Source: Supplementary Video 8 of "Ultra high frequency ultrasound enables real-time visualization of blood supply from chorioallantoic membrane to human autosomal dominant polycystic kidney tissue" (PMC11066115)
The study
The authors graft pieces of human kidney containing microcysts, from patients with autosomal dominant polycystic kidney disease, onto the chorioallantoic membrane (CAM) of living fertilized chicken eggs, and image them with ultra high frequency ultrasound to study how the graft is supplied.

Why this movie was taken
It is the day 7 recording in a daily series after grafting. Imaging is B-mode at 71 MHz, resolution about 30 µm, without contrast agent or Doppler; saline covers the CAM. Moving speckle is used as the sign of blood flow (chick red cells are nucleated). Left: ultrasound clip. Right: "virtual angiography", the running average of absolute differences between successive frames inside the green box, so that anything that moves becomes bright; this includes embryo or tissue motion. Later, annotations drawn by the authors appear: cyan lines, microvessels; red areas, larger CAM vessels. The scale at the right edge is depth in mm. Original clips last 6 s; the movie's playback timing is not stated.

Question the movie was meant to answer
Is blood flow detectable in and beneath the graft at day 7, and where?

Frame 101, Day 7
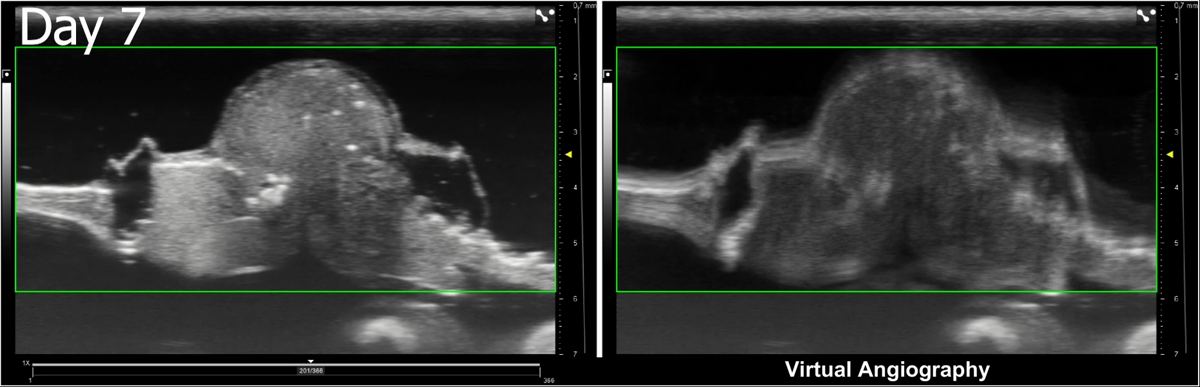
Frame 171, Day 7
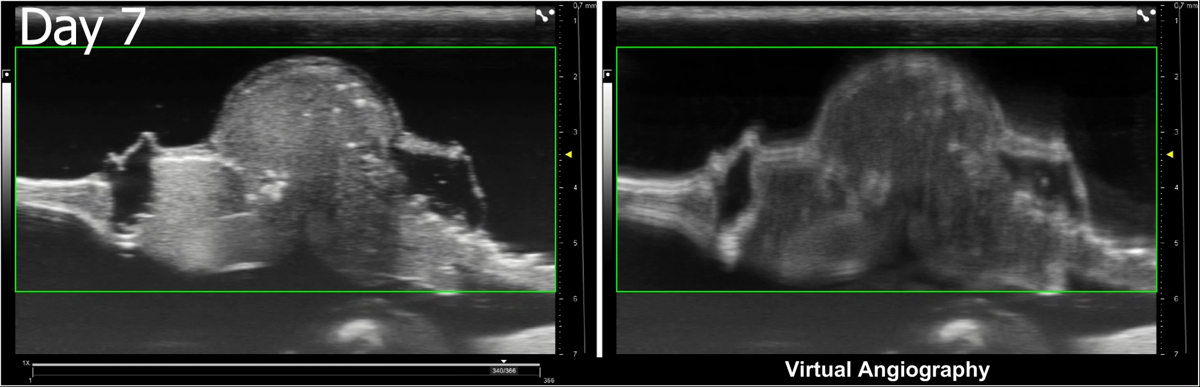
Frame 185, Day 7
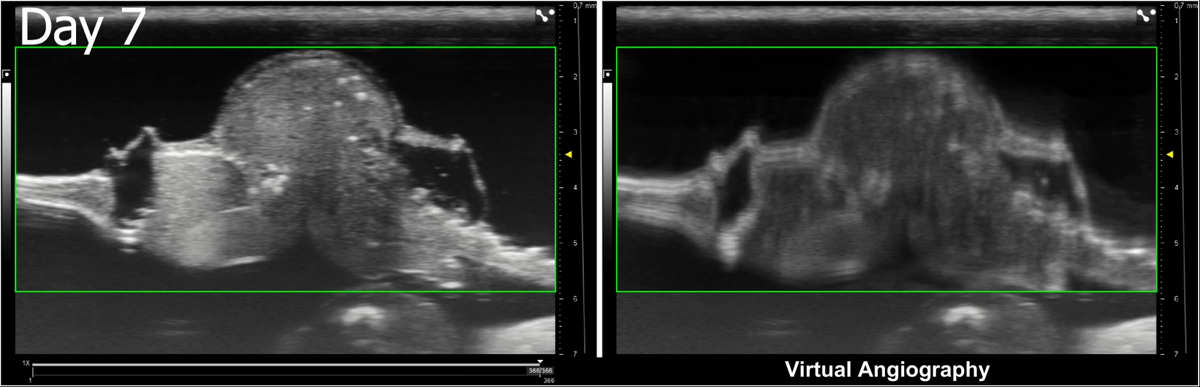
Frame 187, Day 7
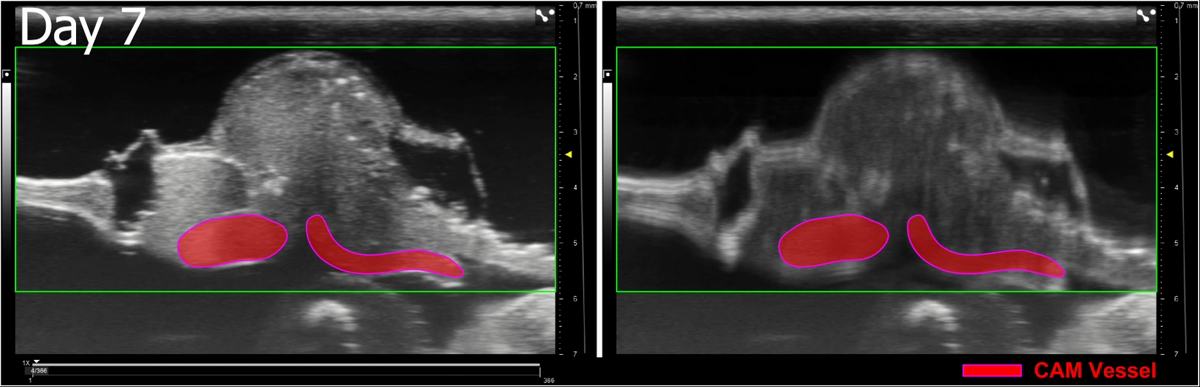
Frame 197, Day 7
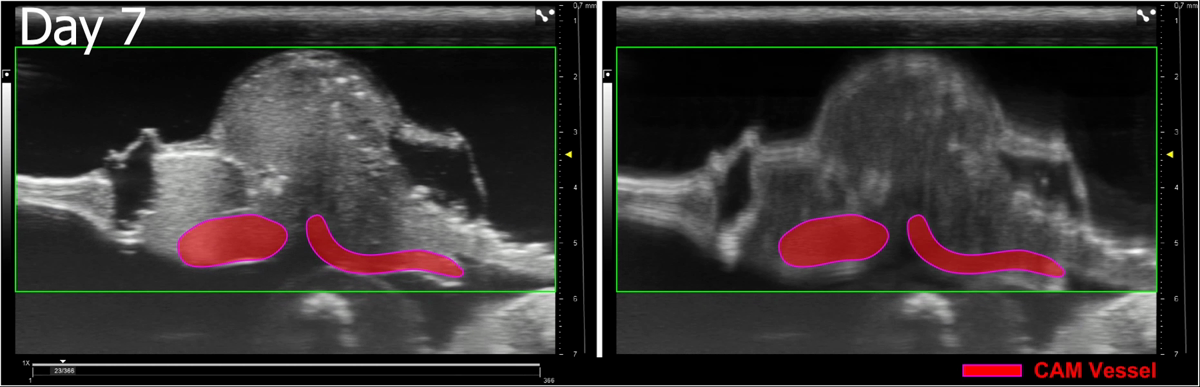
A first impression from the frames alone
One rising streak is in continuity with a moving-blood patch, but lies among several parallel beam-aligned streaks. Frames: during the long quiet spell a thin faint streak rises from just above the rounded deep patch. The authors later trace their longest microvessel along it, and the notes record extra speckle change over its lower 1 mm or so. Earlier map frames (about 32-48) show several near-parallel streaks in the same core, all along the beam, and most of them received no vessel tracing. Knowledge: flow artefacts in ultrasound usually trail below a vessel, so a streak above the long vessel is not easily its tail. Shadow edges from echogenic specks can, however, make beam-aligned streaks. Inference: this is the best candidate in the clip for chick blood entering the graft. It could equally be one member of a family of shadow edges that happens to end on a vessel.

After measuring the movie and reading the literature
One drawn graft vessel shows flow, mainly low down
In this day 7 ultrasound clip, the lower 0.4 mm or so of the longest vessel the authors drew flickers like moving blood after tissue motion is removed while five streaks beside it do not, but this part is not shown to lie inside the human tissue.

The question was whether a faint streak above the near end of the long membrane vessel is blood entering the graft, or one of several shadow edges along the beam. The decisive tests, tilting the beam and adding contrast, cannot be run on this file, and no direction of flow or heartbeat could be read. Those two readings also failed in the large vessels, so they do not count against the streak.

The streak and its parallel neighbours are present in the authors' motion map, and two neighbours are about as strong. That map adds raw frame differences, so swaying texture shows up as well as blood. I rebuilt it after tissue registration. The large patch and the rounded vessel end light up, as they should. The traced streak does too; 0 of 5 untraced streaks does (0.01-0.05 against 0.20). The first reader named this as the comparison that could refute the vessel reading, and it did not.

Support is uneven. The lowest 0.4 mm beats every shifted copy of the trace on two measures in 4 of 4 time windows. The middle part does so by speckle decorrelation in 2 of 4, because an untraced patch to its left is as active in the quiet spell. The top is weak: absent by decorrelation in one window, slightly raised in raw difference in all four.

One result weakens the case. A simulated static scene also scores up to 0.14 in the low segment, and can rank first, because contrast is low there. One real window, at 0.16, is hardly above that. Raw difference separates the two: raised in 4 of 4 real windows, in 0 of 12 simulated segments. A shadow edge is thus unlikely, not excluded.

Under a strict test of all traces, 1 of 8 day 7 pieces passes, and it is this streak's lower end. On days 3, 5 and 6 the counts are 10 of 19, 6 of 17 and 7 of 14. Day 7 is a poorly supported map with one good trace. The day 6 counterpart is mixed, and its identity untested.

Entry into human tissue is not shown. The secure part lies below the level of the membrane shelf, between two membrane lobes, and may be a stalk under the graft.

The paper already draws the streak as a microvessel in Fig. 3 and Video 8, and supports anastomosis separately at 12 h. Contrast-free flow imaging of CAM grafts with motion removal is published (PMC6426859). What remains is a check on one annotation.

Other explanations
1. Shadow edge or beam-aligned texture (12% for the lower part; the likely but untested cause of the 5 other streaks). For: follows the beam within about 1 px at y186-210 and lies in a dark column; static simulation gives up to 0.14. Against: real 0.16-0.38; raw excess 4 of 4 real windows, 0 of 12 simulated segments.

2. Flow artefact spread from the CAM vessel (4%). For: contiguous. Against: tails usually fall below a vessel (established knowledge); tissue above two other flowing areas stays at 0.03 and 0.05.

3. Out-of-plane motion (4%, not simulated). For: the embryo moves and a vertical sway of a few px remains. Against: confined to 7-9 px, in 4 of 4 windows.

4. For the middle part, a broader perfused zone rather than one vessel (40%). For: an untraced patch at x302-314, y165-190 changes as much (normalised difference 0.040 in both quiet windows, 0.034 in frames 9-25). It lies near the lower end of the upper left trace.

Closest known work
PMC11066115 (source; opened) is nearest: same streak, same vessel reading. New here: only a per-trace test and the comparison with untraced streaks.
PMC6426859 (opened, passages): contrast-free high-frequency imaging of Renca tumours on CAM, with SVD filtering to separate blood from moving tissue, checked by histology. Same principle; differs in tissue, raw IQ data and 3D sampling.
PMC10000919 (opened, passages): Doppler ultrasound and OCT angiography of vessels in uveal melanoma grafts on CAM.
PMC9277080 (opened, passages): kidney explants connected to CAM blood flow, shown by dye injection.
PMC13710809 (opened, passages): 71 MHz volume imaging of human pancreatic tumour on CAM; notes motion artefacts.
PMC7509671 (abstract only): ultrasound speckle decorrelation velocimetry.

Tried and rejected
Global registration left edge artefacts, so local optical flow was used. Kymographs and 2D displacement gave no direction, in large vessels either (the script stopped on its last control box). Pulsatility: no shared heartbeat; streak-knob correlation 0.17, below streak-control 0.32. The z-scores of a check were replaced by sliding shifted copies. Rank by decorrelation alone was rejected as proof because static simulations can rank first. The by-eye claim for days 3 and 5 was replaced by counts.

